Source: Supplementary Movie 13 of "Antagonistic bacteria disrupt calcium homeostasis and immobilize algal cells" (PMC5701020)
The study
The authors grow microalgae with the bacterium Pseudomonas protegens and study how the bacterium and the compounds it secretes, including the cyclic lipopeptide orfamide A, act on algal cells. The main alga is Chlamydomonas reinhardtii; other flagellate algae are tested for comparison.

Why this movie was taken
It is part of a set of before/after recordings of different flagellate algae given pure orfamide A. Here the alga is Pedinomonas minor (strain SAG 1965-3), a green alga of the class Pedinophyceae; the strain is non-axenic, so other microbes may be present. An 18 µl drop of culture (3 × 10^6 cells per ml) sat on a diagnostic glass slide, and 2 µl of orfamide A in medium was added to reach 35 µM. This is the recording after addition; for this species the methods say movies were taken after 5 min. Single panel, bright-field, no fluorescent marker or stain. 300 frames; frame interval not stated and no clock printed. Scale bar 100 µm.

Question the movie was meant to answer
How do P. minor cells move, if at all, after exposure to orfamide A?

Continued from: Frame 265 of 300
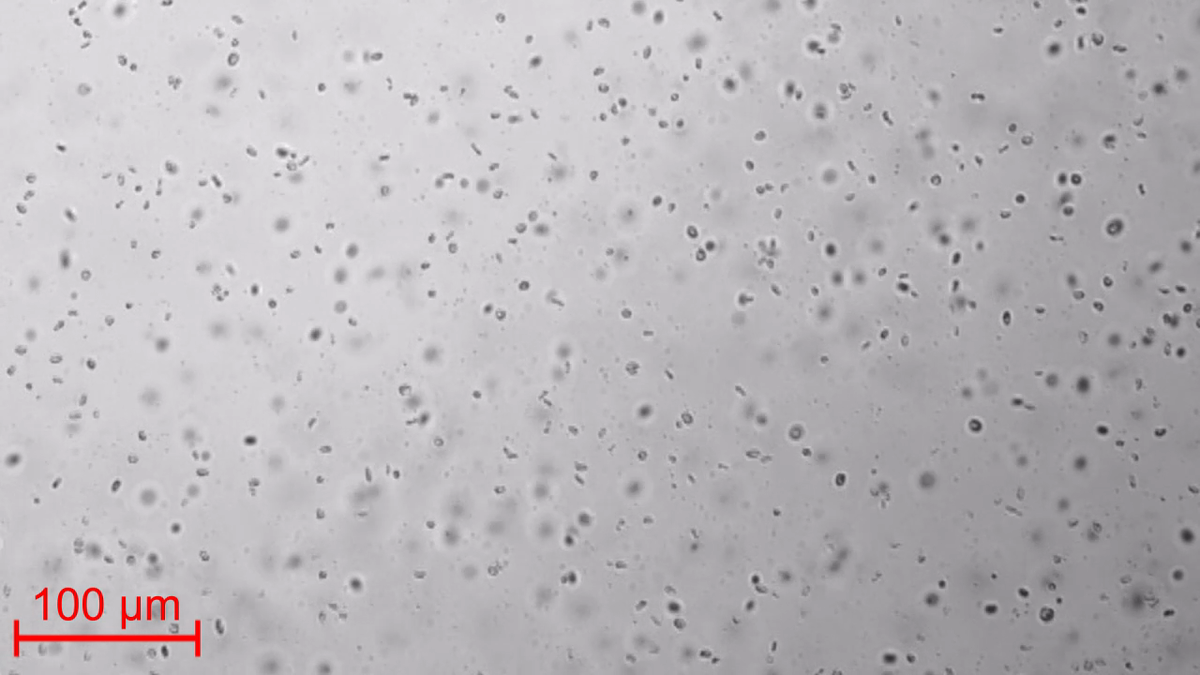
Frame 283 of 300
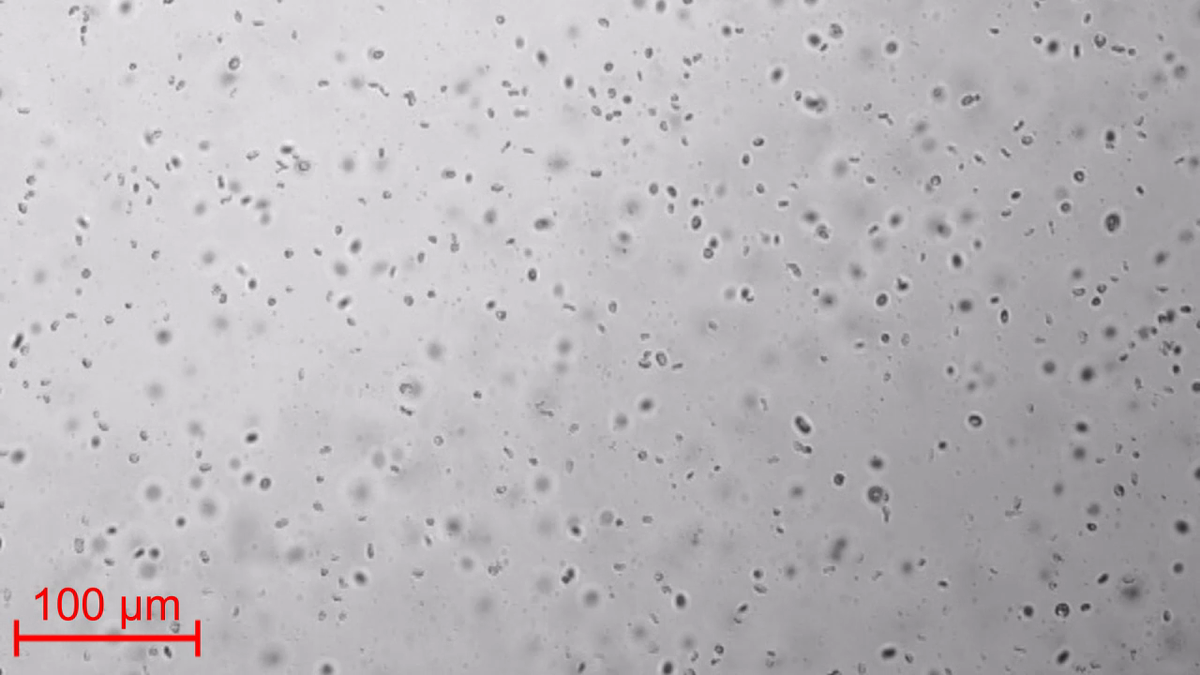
Pedinomonas cells near the end of the recording swim as strongly as at any time before. From the right side, one dark alga crosses toward the middle on a nearly straight course, about 120 µm between frames 265 and 275, roughly 12 µm per frame. Left of centre, a slender alga covers about 55 µm between frames 274 and 283 at an almost constant 6 µm per frame, past a defocused cell that holds position. Blurred cells shift together by only about 4 µm in this interval, so both runs need sustained flagellar beating.

Nearby, a dark alga moves diagonally about 30 µm by frame 277, then nearly stops travelling sideways and blurs. It may have paused or turned along the viewing axis, so this need not be an effect of orfamide A.

Right of centre, a large defocused cell slowly sharpens while moving about 28 µm to a small anchored group. Close by, the large held cell changes from a ring to an elongated outline almost in place. It is the same cell that turned in place earlier, so this is a swing from end-on to side-on; growth is ruled out. Many anchored cells persist, without widespread lysis.

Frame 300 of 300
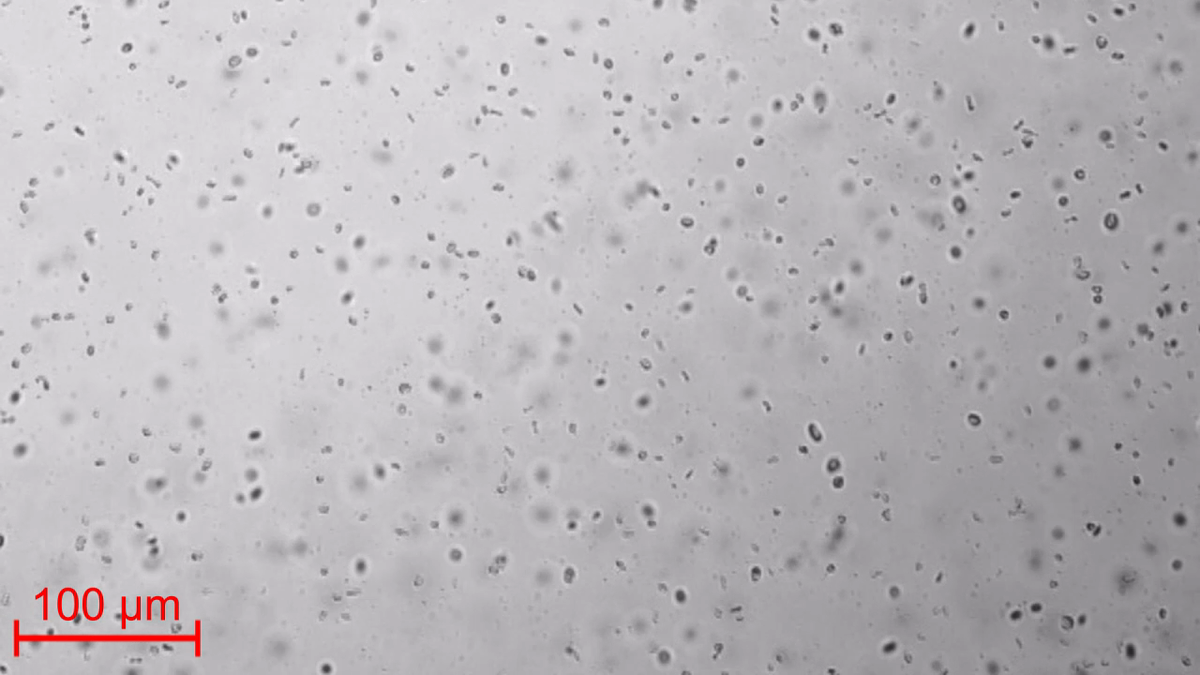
Pedinomonas minor ends the recording with active, swimming cells, so about five minutes in 35 µM orfamide A has not immobilised the population as it does Chlamydomonas. One alga crosses from the right side to the middle on an almost straight path of about 215 µm, at a steady 13 µm per frame for the whole interval. Near the middle, a larger cell sets off slowly, reaches roughly 10 µm per frame around frames 289–294, then slows and blurs, covering about 130 µm. Defocused cells drift only 3–4 µm, so their own flagella drive both runs.

Right of centre, the large cell that had just come into focus beside the anchored group moves on slowly, about 29 µm, and stops against a round cell that never shifted. The elongated held cell next to them does not leave; it keeps swinging about its small partner, through roughly a right angle more than once.

Many anchored cells persist, compact and without widespread lysis. Sustained beating suggests that the calcium-linked flagellar loss seen in Chlamydomonas is absent or weaker here; a review lists the Pedinomonas family among the algae that orfamide A does not deflagellate (PMC10974524). This recording alone cannot exclude that fewer cells swim than before.

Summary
Pedinomonas minor swims with a single flagellum inserted at the side of the cell; dynein motors powered by ATP bend its axoneme. In Chlamydomonas, orfamide A raises calcium and removes the flagella within about a minute (PMC10974524). Here, about five minutes after addition, swimming runs through the whole recording and the whole field: in every interval some 20–50 cells can be followed for more than 25 µm. Swimmers mostly cover 2–10 µm per frame, with the fastest near 16 µm per frame (175–189 and 220–227). One alga travels close to 400 µm at a constant 10 µm per frame (22–59), another about 215 µm (283–300). Blurred cells drift together by only 3–8 µm per interval, so flow does not carry the swimmers. Some cells change course, pause or speed up (58–75, 129–137, 249–265). The share of moving cells shows no sustained fall from beginning to end. Many other cells stay fixed and some drift passively. Cell number stays steady and outlines stay intact, without widespread lysis; held cells lose about a fifth of their contrast, most likely a slow change of focus. Flagella were never resolved.

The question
After exposure to orfamide A, many P. minor-like cells swim actively, in straight or curved paths with pauses and changes of pace, while many others stay still or drift. The population is clearly not immobilised: see 1–16, 22–59, 175–193, 220–234 and 283–300. The companion recordings sharpen this. In C. reinhardtii after orfamide A, only about 0.2% of tracked steps exceed 2 µm per frame, against about 57% of those that could be tracked before treatment. In P. minor the figure is about 6% after and 11% before, and the swimmers' pace is alike (median 3.8 and 3.6 µm per frame). Fast swimming is therefore preserved, and non-swimmers were already common before orfamide A. Whether the smaller share of movers is a drug effect, cells settling, or a difference between drops cannot be told from one recording each, without a solvent control for this species. Frames are unevenly spaced (every third step is about half as long) and carry no clock, so true speeds are unknown. The non-axenic culture leaves some swimmers' identities uncertain.

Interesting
Orfamide A strips flagella from several Chlorophyceae, but reportedly not from members of the Pedinomonas family (PMC10974524). In Chlamydomonas it acts through TRP-type calcium channels, so Pedinomonas may lack the channels or the response that follows; that is a guess. I am confident that swimming persists, not of the mechanism. Calcium imaging and flagellar counts with a solvent control would test it.

Some cells stop and restart (83–91, 249–265). Flagellar beating may be intermittent, or the flagellum may catch on the glass. I am fairly sure of the pace changes, unsure of the cause. High-speed imaging of flagella would test this.

One large elongated cell, right of centre, stays beside the same small partner from at least frame 58 to the end. It tips out of focus and back (67–91), turns through right angles in place (137–193) and swings between ring and oval outlines (222–300), while another large cell swims past it without sticking (246–257). A body held at one point and driven by an active flagellum fits best. Confidence is high that it is one cell, moderate for the tether, and low for its identity: it could be a dividing P. minor or another species.

